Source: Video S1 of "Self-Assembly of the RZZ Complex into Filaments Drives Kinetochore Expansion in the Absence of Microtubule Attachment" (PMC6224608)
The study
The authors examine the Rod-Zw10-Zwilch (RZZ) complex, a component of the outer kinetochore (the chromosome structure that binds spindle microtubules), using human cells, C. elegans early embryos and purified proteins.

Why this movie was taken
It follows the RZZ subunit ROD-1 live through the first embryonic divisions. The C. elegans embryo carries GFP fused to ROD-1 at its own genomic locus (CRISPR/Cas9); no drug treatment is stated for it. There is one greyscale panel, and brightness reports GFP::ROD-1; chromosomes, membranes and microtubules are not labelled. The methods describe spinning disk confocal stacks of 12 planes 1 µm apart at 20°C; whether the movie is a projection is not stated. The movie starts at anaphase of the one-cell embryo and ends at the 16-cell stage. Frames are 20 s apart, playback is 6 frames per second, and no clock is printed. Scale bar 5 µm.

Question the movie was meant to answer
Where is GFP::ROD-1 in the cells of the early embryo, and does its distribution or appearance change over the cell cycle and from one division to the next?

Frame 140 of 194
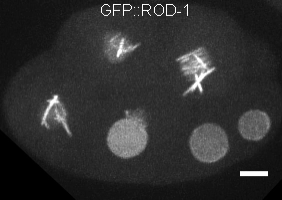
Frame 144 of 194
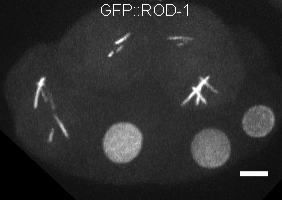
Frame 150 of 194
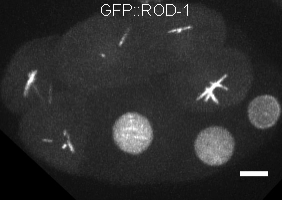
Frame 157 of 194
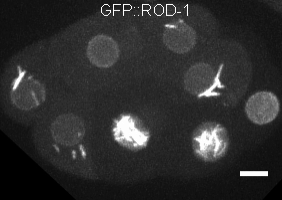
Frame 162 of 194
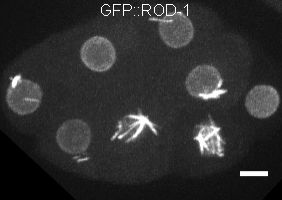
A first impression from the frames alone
The sister that inherits far more filament lags its co-born sister in the next ROD-1 cycle. Seen: at frames 144-155 one sister receives a thick branched cluster and the other a single thin rod. The heavy inheritor still has a clear nuclear rim at frame 178, when its sister looks even. It is still thread-free at frame 188, when its sister and other in-focus AB granddaughters already hold bars; it catches up by frame 190. Its mother had led the AB daughters, so the posterior lead is reversed. Inference: filament load may delay import or mitotic entry, or tie up a factor needed for assembly. Natural sister differences or focal depth could also explain it. The observation argues against old external filaments simply speeding new assembly by seeding. It is one sister pair.

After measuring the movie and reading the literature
Filament-rich sister cell runs slightly late
In one pair of sister cells in one worm embryo, the sister that inherited about six to ten times more leftover kinetochore-protein filament started new filaments about 40 seconds after the other, but it imported the protein normally and was barely later than its cousins, and a second unequal pair showed no lag.

The decisive tests, many embryos with equal or reversed filament shares, full stacks and a cell-cycle marker, cannot be run here. Video S2 ends too early [15] and Video S3 carries permanent mutant filaments [8]. What follows rests on two unequal sister pairs in one embryo; the heavier sister lagged in one of them.

GFP::ROD-1 filaments made in the eight-cell embryo are pulled to spindle poles and passed to daughters, and new ones form in the nucleus before the next division. In the posterior-most visible AB daughter the split is very unequal: one daughter takes a branched cluster, its dorsal sister a single rod, a 6-10 fold difference [1, 14, 20].

The reported lag is there, but smaller and less one-sided than it looked. Threads first raise nuclear texture at frame 188.5 in the heavy sister and 186.2 in the light one: 2.2 frames, 44 s, across 108 settings [20]. The gap survives masking of the printed label [20] and, with a wider range (0.4-2.6), removal of brightness normalisation [36]. The rim fades four frames later at a fixed threshold, two when scaled to each nucleus's plateau [35]. Against three in-focus cousins, however, the heavy sister is late by 1.2 frames (range includes zero) while the light one is early by 1.1. At nuclear contraction the heavy sister coincides with two cousins (191) and the light one is ahead of all (189) [20]. The mother's supposed lead is at most a fraction of a frame [12, 36].

Does filament load cause the lag? Slow import is contradicted: nuclear signal rises alike in both, and the heavy nucleus ends with more ROD-1 [16, 35]. Since lower nuclear ROD-1 abolishes filaments in the paper [18], a brighter nucleus should start earlier. The second pair, 1.7-fold unequal, shows no lag (-0.1 frame) [20]. A granddaughter with little visible filament also keeps a strong rim late and starts threads only at a similarly high level [10, 14, 35].

Results against my reading: all three landmarks order the sisters the same way; 2.2 frames exceeds both the other pair's difference and the one-frame spread of the filament-free mothers [36]; and this is the pair with the largest imbalance.

Ordinary sister asynchrony remains likeliest. The gap is about 4% of a 17 min cycle; published within-generation variation is 1-4% [33], and asynchrony between sisters of the same fate is known [34]. Focal sampling may add to it. A load effect through a factor other than ROD-1, only at high load, is not excluded but is untested.

The paper reports segregation, disassembly and re-formation; I found no sister comparison in its text, Fig 4, Fig S4 or supplements [17-19, 25, 26, 37, 38].

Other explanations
1) Filament load delays mitotic entry or holds an assembly factor (about 12%). For: the most loaded nucleus is last in rim loss and thread onset [20, 35]; it is still thread-free at interior levels (148-160, frames 185-188 [10]) above those at which light (129-135), left (113-125) and botleft (105-113) start. Against: the load-free-looking topmid nucleus also starts only at about 150, so a high level without threads is not special to load [10, 36]; no lag in the second pair; heavy contracts with two cousins; n=1. Slow import or shortage of ROD-1 is contradicted [16, 35]; shortage of another factor is untested.
2) Focal sampling or measurement (about 13%). For: some sisters are visibly out of focus; the gap is two frames; the two brightest nuclei have the two latest onsets, as a contrast bias would give. Against: un-normalised texture gives almost the same gap [36]; edge sharpness of the sisters is similar (0.367 vs 0.318 at 177; 0.218 vs 0.196 at 187) [20]; rim and contraction order agree.
3) ROD-1 released from the dissolving cluster brightens heavy's rim and nucleus, without a clock change (about 3% as the whole story). For: brighter heavy sisters in 2 of 2 pairs in Video S2 [16]. Against: does not explain later threads; H2B shows the same bias there.
4) Old external filaments seed new assembly: not favoured, as heavy is not earlier, but the rods lie outside the nucleus, so this is a weak test.

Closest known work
Nearest for the timing: PMC4309120 (opened, passages): division timing in AB and MS lineages varies 1-4% CV within a generation; same kind of small asynchrony, but NEBD marker, 25°C and no filaments. PMC4501849 (opened, passages): asynchrony between sisters is widespread, also with the same fate, and genetically controlled; 1.5 min sampling; I did not obtain the value for this pair. Nearest for the filaments: PMC6224608 (source, opened): same filaments, segregation and re-formation; no sister timing. PMC4232767 (opened, passages): CTP synthase filaments in fission yeast go unequally and randomly to one daughter; I saw no test of a cell-cycle effect. PMC10355831 (abstract in search only): stepwise pore disassembly at mitotic entry. What is left as new: only that in 1 sister pair the heavier inheritor of RZZ filament was the later one.

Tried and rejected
Simple rim ratio with rods inside the ring [10]: replaced by a sector-masked ratio [13, 35]. Filament mass near nuclei in late interphase [16]: rejected, nuclear halo inflates it; early cell boxes used [20]. Label text causing the light nucleus's early onset: same mask on the other nuclei, lag stayed [20]. Brightness normalisation causing the lag: un-normalised texture, lag stayed with wider range [36]. Slow import in heavy: rejected [16, 35]. Mother leading: at most sub-frame [12, 36]. P3/C nucleus as timing comparison: different lineage and poor segmentation, not used. Repeated or spliced frames: none, smallest mean frame difference about 4 [5].

